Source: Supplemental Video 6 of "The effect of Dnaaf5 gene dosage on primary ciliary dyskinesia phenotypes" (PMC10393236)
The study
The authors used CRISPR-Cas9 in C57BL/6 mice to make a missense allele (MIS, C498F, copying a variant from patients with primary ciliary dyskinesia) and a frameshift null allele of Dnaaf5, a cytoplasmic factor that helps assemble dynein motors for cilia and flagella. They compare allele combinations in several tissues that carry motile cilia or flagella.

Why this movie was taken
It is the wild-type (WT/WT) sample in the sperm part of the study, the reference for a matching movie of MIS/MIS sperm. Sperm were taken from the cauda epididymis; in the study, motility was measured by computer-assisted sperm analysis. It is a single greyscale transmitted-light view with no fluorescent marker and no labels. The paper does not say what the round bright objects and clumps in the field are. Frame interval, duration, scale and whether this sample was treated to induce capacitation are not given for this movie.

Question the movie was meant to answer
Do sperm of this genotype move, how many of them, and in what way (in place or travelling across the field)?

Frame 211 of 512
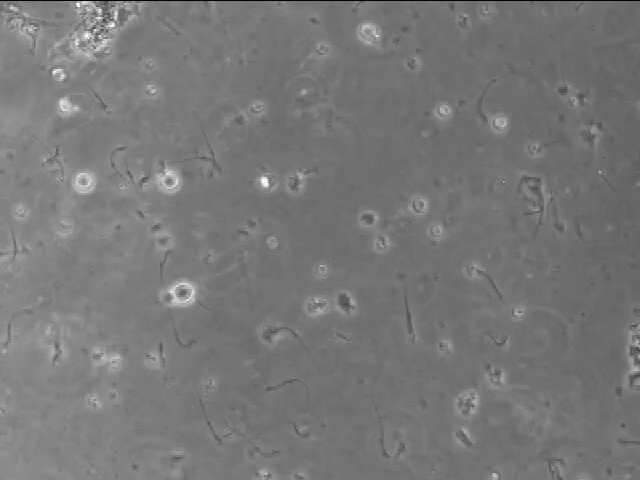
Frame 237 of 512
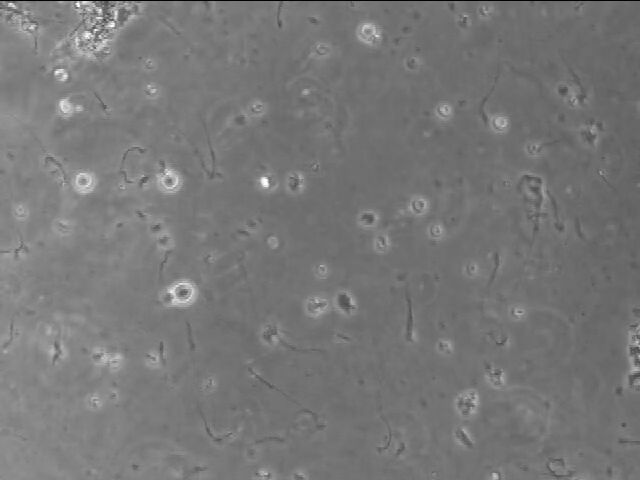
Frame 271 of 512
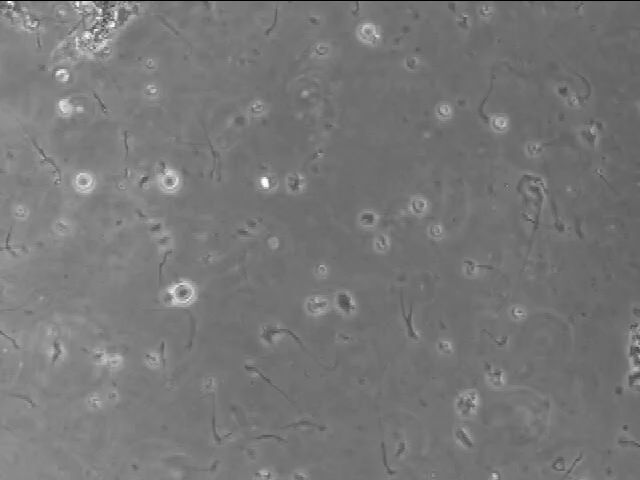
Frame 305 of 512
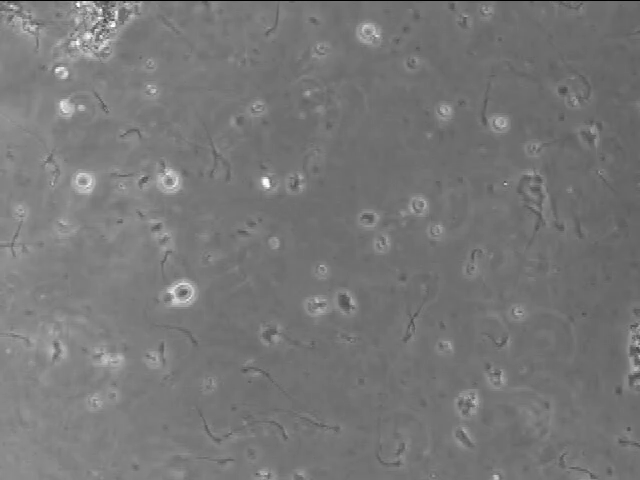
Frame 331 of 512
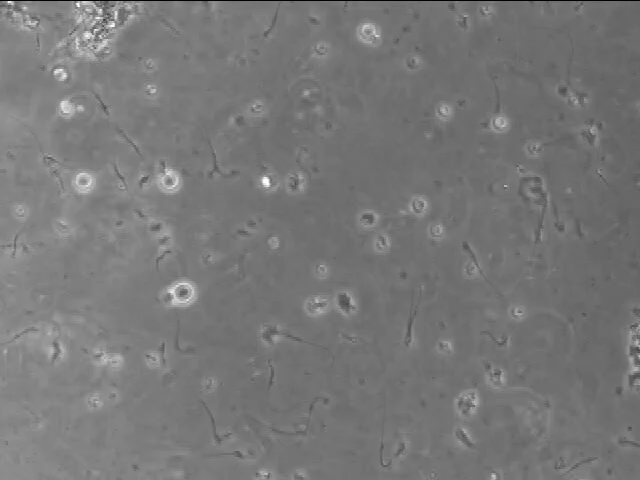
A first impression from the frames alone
Joined pair opens and closes like a mirror-image loop, suggesting two flagella beating in opposite phase or one folded tail. Frames: the structure looks like one straight line around frames 190-248, opens to a V by 271-277, crosses as an X near 305, and forms a closed narrow loop near 407-429 and again near 467-483, with a line or two parallel tails between. The arms bow away from each other and come together while the joined end stays shared and slowly advances. Established knowledge: nearby flagella can interact through the fluid, often tending toward synchrony. Inference: mirror-like opening would be an opposed-phase state enforced by a head-to-head joint. A single sperm folded back on itself would give a similar outline. The phase relation is a separate question from the net displacement already noted.

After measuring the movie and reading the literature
Joined sperm tails loop, mostly swaying together
In a normal mouse sperm sample, one pair of tails joined at one end forms a loop that widens and narrows, and in the 167 of 512 frames where both tails were tracked they more often swung to the same side, with a short lag, than beat as mirror images.

Three things could not be settled: how many heads the pair has, how the tails are phased in the two thirds of the movie not tracked, and what coordinates them. No lone-sperm or unrelated-pair comparison was run, and a bend measure that ignores whole-body sway gave no clear sign. What follows concerns one pair.

The object is real. It is there from the first frame and its joined end leads as it creeps about 45 pixels. Repeated frames, drift and key frames do not explain it. Around frames 181-197 it is kinked, not straight as first described.

One folded sperm is unlikely. When the arms spread, both have free ends. In 3 of 5 traced frames the arms and neck total 78-90 pixels, while single sperm mostly top out at 55-66. The other two frames total about 66-67 and show unequal contrast mid-arm, so they do not help. A wide flat base at 407-413 hints at two heads; a single blob at 97-105 leaves a two-tailed sperm possible.

The mirror-image claim mixes shape with timing. The outline is mirror-like: tails leave side by side, bow apart and cross, and the gap pulses every 17-20 frames. But in the 167 frames where both arms were tracked, 11 of 15 turning points of the left arm had a same-direction turn of the right arm within about a quarter beat. In frames 280-375 this was 8 of 8. In frames 402-472 it was only 3 of 7: one was opposed near frame 410, one lagged by 7 frames, and along most of the loop the velocities agreed no more than chance. Shared sideways motion still exceeded opposed motion at all five heights in both windows, and parallel bending is visible at 430-436 and 452-458. Some of this may be the whole pair swaying, and arms merged in up to 48% of frames in the first window. Early frames, with wide V openings at different times for each arm, may not fit. So same-side motion is likely where tracked, not shown for the whole movie.

The pair did not recur in four other movies, three of them short and lightly searched. In the main movie another V was two sperm that parted.

Figure 4 and the passages of paper and supplement I read do not mention pairs. Head-joined pairs with synchronous tails are described in bull sperm, and motile two-cell agglutination is common there. What remains is one house-mouse example of a known behaviour. A head stain, a known frame rate and more pairs would decide it.

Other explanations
1) Stable mirror-image beating. For: gap cycles; opposed event near 409-410; wide V opening in 40-110. Against: 8 of 8 turning points nearly coincide in 280-375, and common motion exceeds opposed at 5 of 5 heights in both windows (25). About 8% as the main state in tracked windows; untested elsewhere.
2) No coupling, each arm drifting in phase. For: looser second window, chance velocity agreement at 14-20 px, bend test null. Against: 280-375 and near-base correlations well above shift limits. About 20%.
3) One folded sperm. For: unequal middle-third contrast in frames 21 and 45. Against: two free ends, X crossing, 78-90 px total in 3 of 5 traced frames (4, 16, 26, 30). About 5%.
4) One two-tailed sperm. For: single blob below the fork at 97-105 (16). Against: flat base at 407-413 (30); rare in wild-type mice (established knowledge). About 18%, not excluded.
5) Chance overlap. Against: shared end in every sheet from 1 to 480 and at 504 (4, 30) while moving. About 2%. A neighbouring V that parted (15) shows contact can be transient.
6) Compression artefact. Against: period 17-20 frames, not 30 (3, 25). Under 1%.

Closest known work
NEAREST: PMC9591104 (opened at passages, 37): thawed bull sperm adhere by their heads; over 80% of bundles hold two cells and the pair's flagella 'could display synchrony' (Fig 1B, Video 1, not viewed). Same: head-joined pair with coordinated tails. Left as new: only a house-mouse example and its left/right timing in one pair.
PMC13031697 (opened at passages, 34, 36): bull bundles by mode decomposition; synchrony tied to speed, some spectra read as less coordinated. No left/right phase in passages read.
PMC7463926 (opened at passages, 33): bovine head-to-head agglutination, two-cell pairs the main class, motile; says agglutination is reported in many mammals and pairs in opossums.
PMC4123693 (opened at passages, 38): Peromyscus head-adhesion aggregates; velocity and geometry, not tail phase.
Seen only in search lists, not opened: PMC8471468, PMC7616080. One search for Mus pairs (39) gave no matching report; that is a thin search.

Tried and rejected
Largest-component tracking lost the pair in some frames (9; frame 353). First two-ridge tracking jumped at merged frames in 265-396 (21); its replacement (25) was checked by overlay only for 402-472, so 280-375 has no overlay check, and its 2 extra right-arm turning points may be jumps. Bend correlation: null. Head-fixed correlation: kept but biased upward. Head counting: too few pixels. Three other V-like candidates in the main movie (15) were two sperm that parted, passing or crowded sperm, and a nearly still bent object. MIS/MIS V (31) barely changes. No Hz or micrometre values can be given.

